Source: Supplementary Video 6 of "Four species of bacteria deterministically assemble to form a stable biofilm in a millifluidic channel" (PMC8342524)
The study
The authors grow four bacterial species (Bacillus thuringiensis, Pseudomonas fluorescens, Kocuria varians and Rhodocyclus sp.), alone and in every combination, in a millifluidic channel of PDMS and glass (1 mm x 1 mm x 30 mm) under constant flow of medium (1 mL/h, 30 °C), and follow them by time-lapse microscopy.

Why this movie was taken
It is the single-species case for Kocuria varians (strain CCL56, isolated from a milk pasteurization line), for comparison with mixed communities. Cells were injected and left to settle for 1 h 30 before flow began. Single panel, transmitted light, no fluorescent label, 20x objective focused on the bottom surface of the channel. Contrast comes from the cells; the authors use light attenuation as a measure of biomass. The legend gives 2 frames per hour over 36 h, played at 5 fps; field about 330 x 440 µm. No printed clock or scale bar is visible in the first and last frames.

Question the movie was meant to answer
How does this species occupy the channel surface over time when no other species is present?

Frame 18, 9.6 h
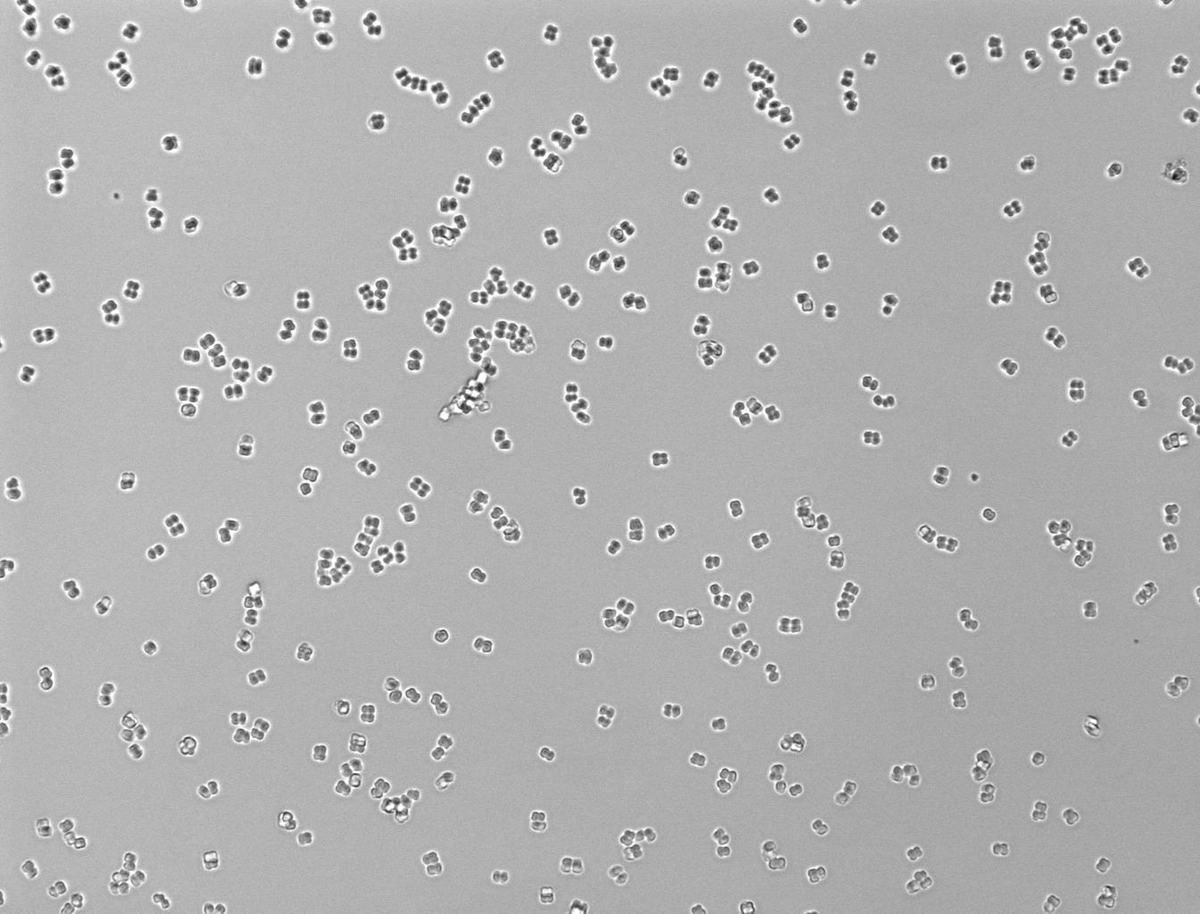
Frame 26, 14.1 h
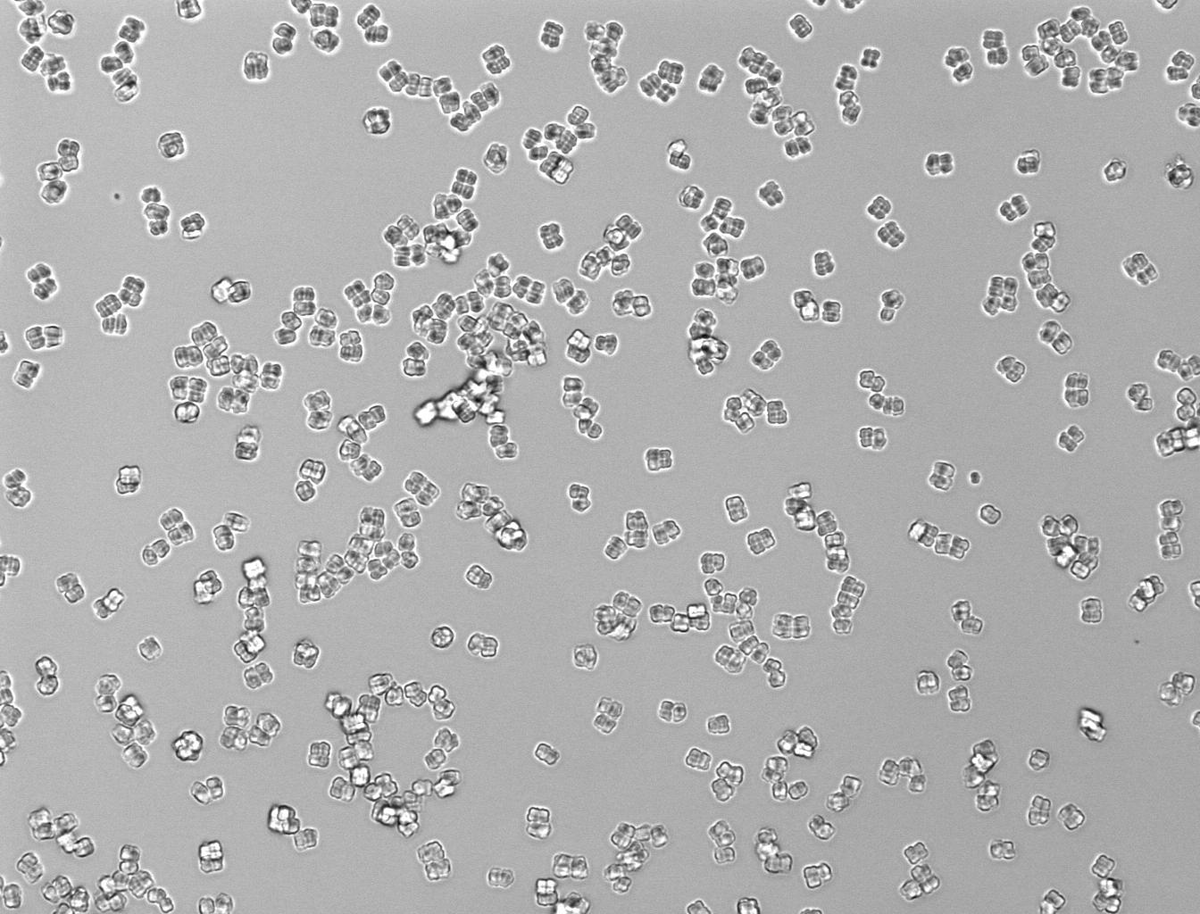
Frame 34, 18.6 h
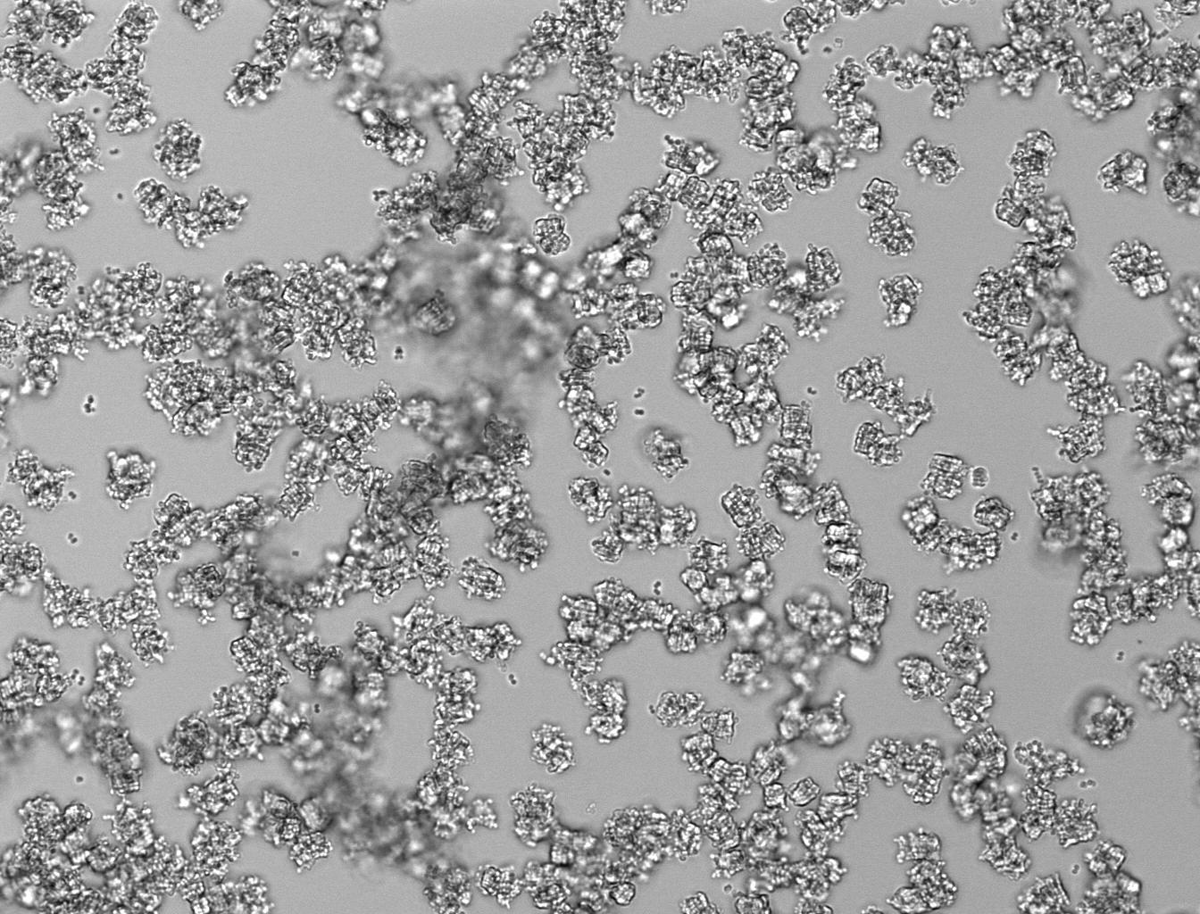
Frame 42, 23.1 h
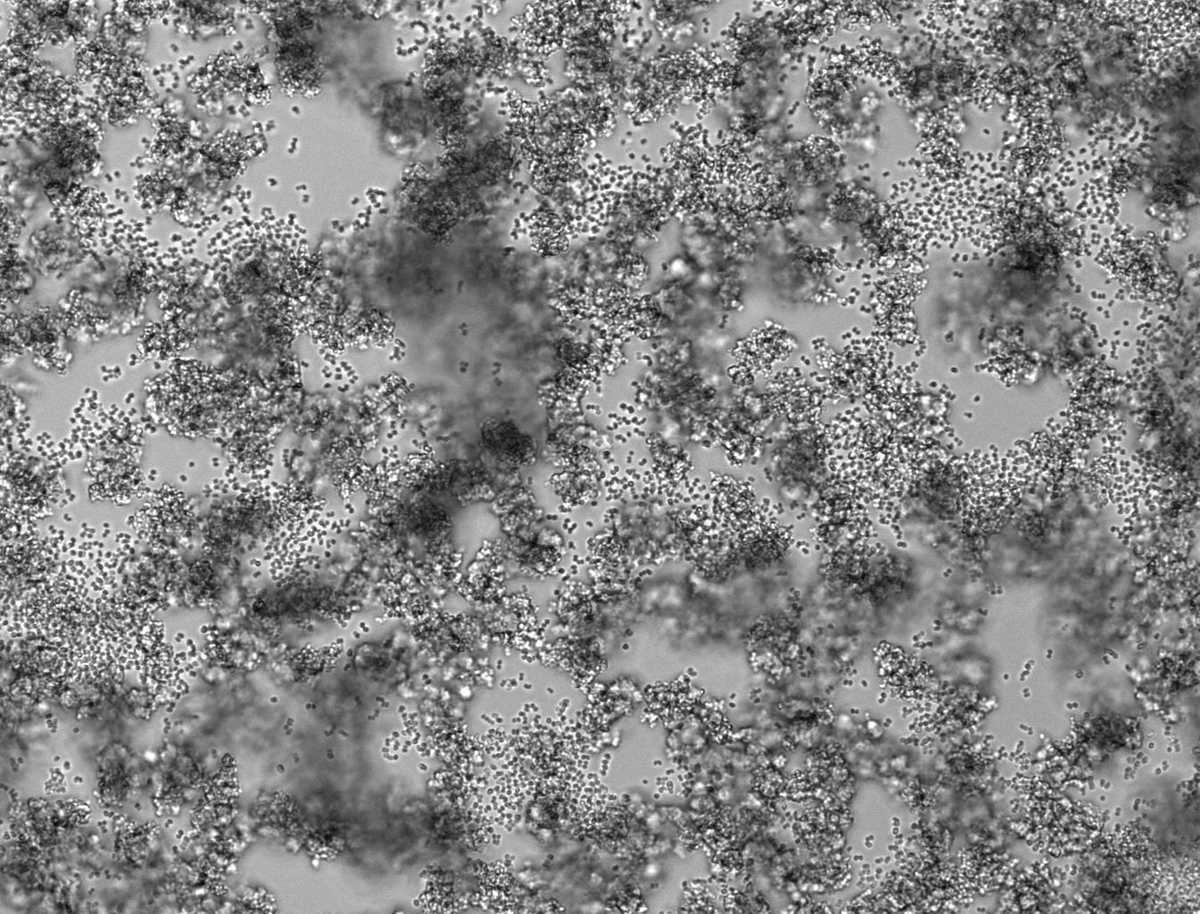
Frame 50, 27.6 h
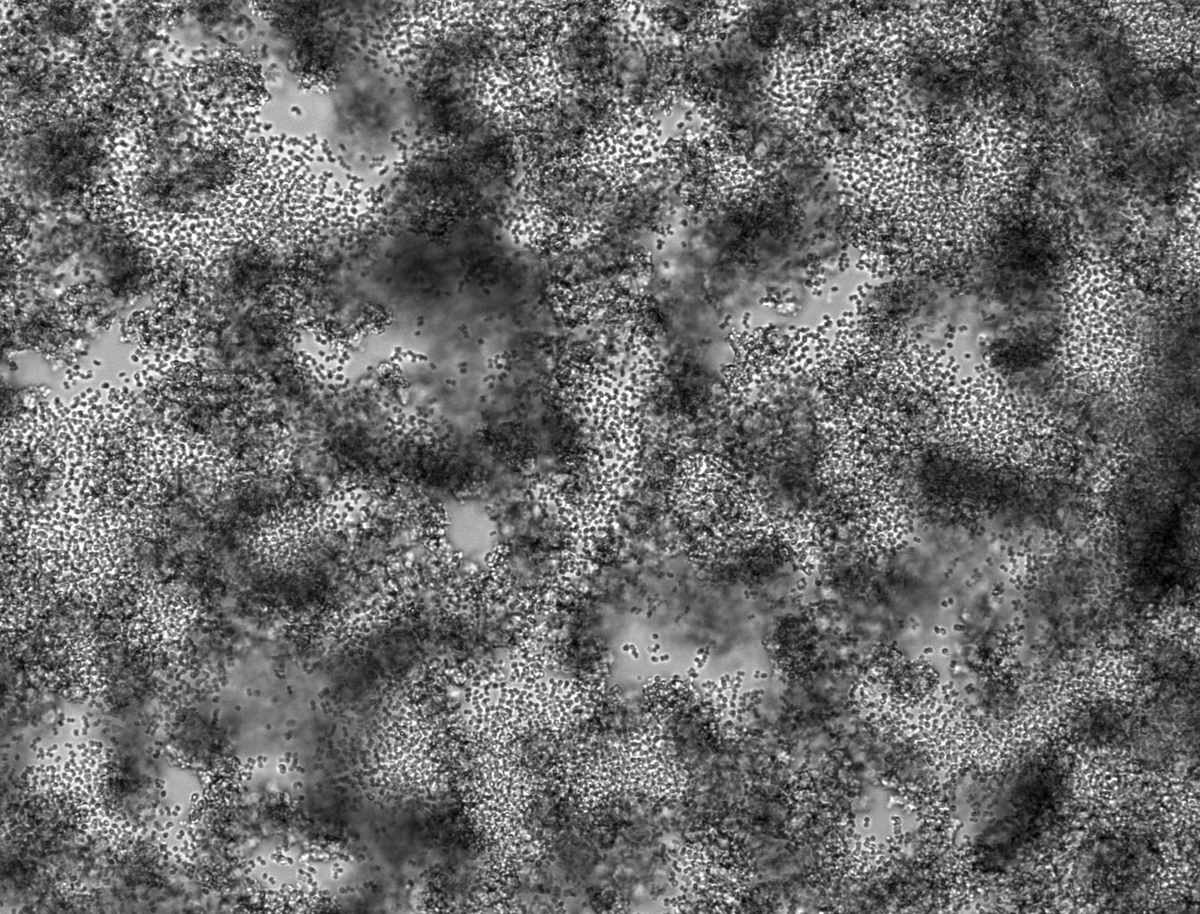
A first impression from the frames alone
Packets turn granular almost together, whether crowded or isolated. Roughening is nearly absent at 15.2 h, starts around 16 h and is widespread by 18 h, including in packets with open floor around them. A trigger set by local crowding should spare the isolated packets. The timing points to a cue shared through the medium, or to a counter within packets such as generation number, wall tension or size. Some blocky, refractile packets persist to about 19 h in the lower centre and under the central mass, so the spread of timing is informative. The authors already note bursting; the near-synchrony and its independence of neighbours are what deserve testing.

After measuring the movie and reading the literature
Bacterial packets break up within two hours
In this one movie, most packets of the bacterium Kocuria varians change from smooth blocks to loose, granular cells within about two hours of each other, including all 18 scored groups with clear floor around them, but larger packets and those on the left of the view tend to go first, and the cause is untested.

First, the limits: this is one movie of one field, no replicate Kv-only movie exists, and the tests that would identify a trigger (staggered seeding, fewer founders, conditioned medium, other flow rates) cannot be run on it.

What is seen: Kocuria varians grows as smooth cubic packets until about frame 28, then pushes out single cells and turns granular. A texture classifier calls 3% of units granular at frame 28, 40% at 31 and 88% at 33. By eye, 148 of 156 usable units could be scored; onset was frame 31.4, SD 1.04, 5-95% within frames 30-33, under two hours. Frame-to-frame pattern correlation falls over the same window. Protruding cells are plain when enlarged. The first reader's observation is confirmed.

Isolated units are not spared: 18 of 18 with more than 20 px of open floor turned in frames 30-34. They are not strictly independent of neighbours, though. Raw crowding goes with earlier bursting (rho -0.29), and the classifier puts isolated single-founder units 0.8 frame later, p=0.008. The effect is not significant once size and position are included, but crowding could act through growth.

Timing has two trends the first reader did not report. Larger units tend to go earlier (rho -0.41, though quartiles are not monotonic), and left goes before right (rho 0.46; 1.4 +/- 0.3 frames across the field after size adjustment). The reader's refutation, timing that tracks position along the flow, is partly touched: the paper's figures suggest this axis runs across the channel, but no wall is visible here.

A fixed size threshold predicts 10.9 frames of delay per e-fold of area; 53 separated units give 2.3 +/- 0.4. Against my reading, size does narrow at burst when the halo is subtracted (0.358 to 0.312), and height is unseen. Some units burst one block at a time, unexpected of a uniform cue. A generation counter cannot be separated from a clock. I favour a common schedule modulated by growth and position, cause untested.

The authors already report the bursting near 15 h and Fig. 8c shows it; in the passages read they do not time it per packet. The Supplementary Fig. 5 image was not opened, only its text. The nearest opened outside paper, PMC5383330, shows synchronized, contact-independent dispersal in meningococci. In the four-species movie Kv clusters stay small and do not visibly burst, which is not a clean control. This is a new case of a known kind.

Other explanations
1. Fixed size or wall-tension threshold per packet, about 17%. For: larger earlier; the smallest unit, 110, is the latest by eye, frame 35; narrowing with halo subtracted. Against: slope about one fifth of prediction (2.3 vs 10.9; core area 1.8 vs 8.7).
2. Position as the main driver (shear or supply across the channel), about 10%. For: x rho 0.46, all three scorings. Against: size remains t=-4.4 beside x. A left-side focus difference may contribute. Whether x is across or along the flow is inferred from the paper's figures; no wall is visible here.
3. Local crowding trigger, about 7%. For: raw rho -0.29; isolated later in the classifier (p=0.008). Against: not significant once size and position are included, and 18 of 18 isolated units still turn in the window.
4. Handling or medium change, about 4%. No experiment log seen. Gradual onset and size dependence argue against a step.
5. Artefact as the whole effect, about 2%. Protruding cells are visible.
Within the favoured 60%:
- Generation counter: faster growers go earlier (slope -45 +/- 17, p=0.01) but the prediction is -345; growth-rate reliability of 0.06 makes this test close to uninformative.
- Uniform medium cue with nothing else: disfavoured by size, x and half-burst units. Inference from stated dimensions: 30 µL renewed about every 2 min, so a secreted cue must exceed washout or act near the wall.

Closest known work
PMC8342524 (source, passages opened): same bursting, population level.
Nearest outside it: PMC5383330 (passages opened). Neisseria meningitidis microcolonies disperse in a synchronized phase of about 20 min near 4.5 h through diffusible host lactate, including colonies not touching host cells. Same: near-synchrony without contact. Differs: static wells, pilus aggregates, identified cue.
PMC8445170 (passages opened): that dispersal depends on bacterial concentration, pilus retraction and protein synthesis; unsynchronized at 32 °C.
PMC8650569 (passages opened): companion 4-species model; no K. varians bursting in the passages.
PMC5393624 (abstract only): LytB hydrolase separates Streptococcus gordonii chains; a lead only.
Searches for Kocuria/Micrococcus packet break-up timing gave nothing closer.
Left as new: the per-unit timing spread and its dependence on size and position in clonal K. varians packets under flow, from one movie.

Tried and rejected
First mask merged everything after frame 30 and was replaced. First classifier run failed on a library argument. Founder-count test dropped: a unit with two founder spots still holds separate packets. Generation-counter test too noisy (growth reliability 0.06). Eye scores came from one scorer who saw unit size in the montage, so they were not blind. Unadjusted crowding effects were significant and are reported; adjusting for size could also remove a real effect if crowding acts through growth.

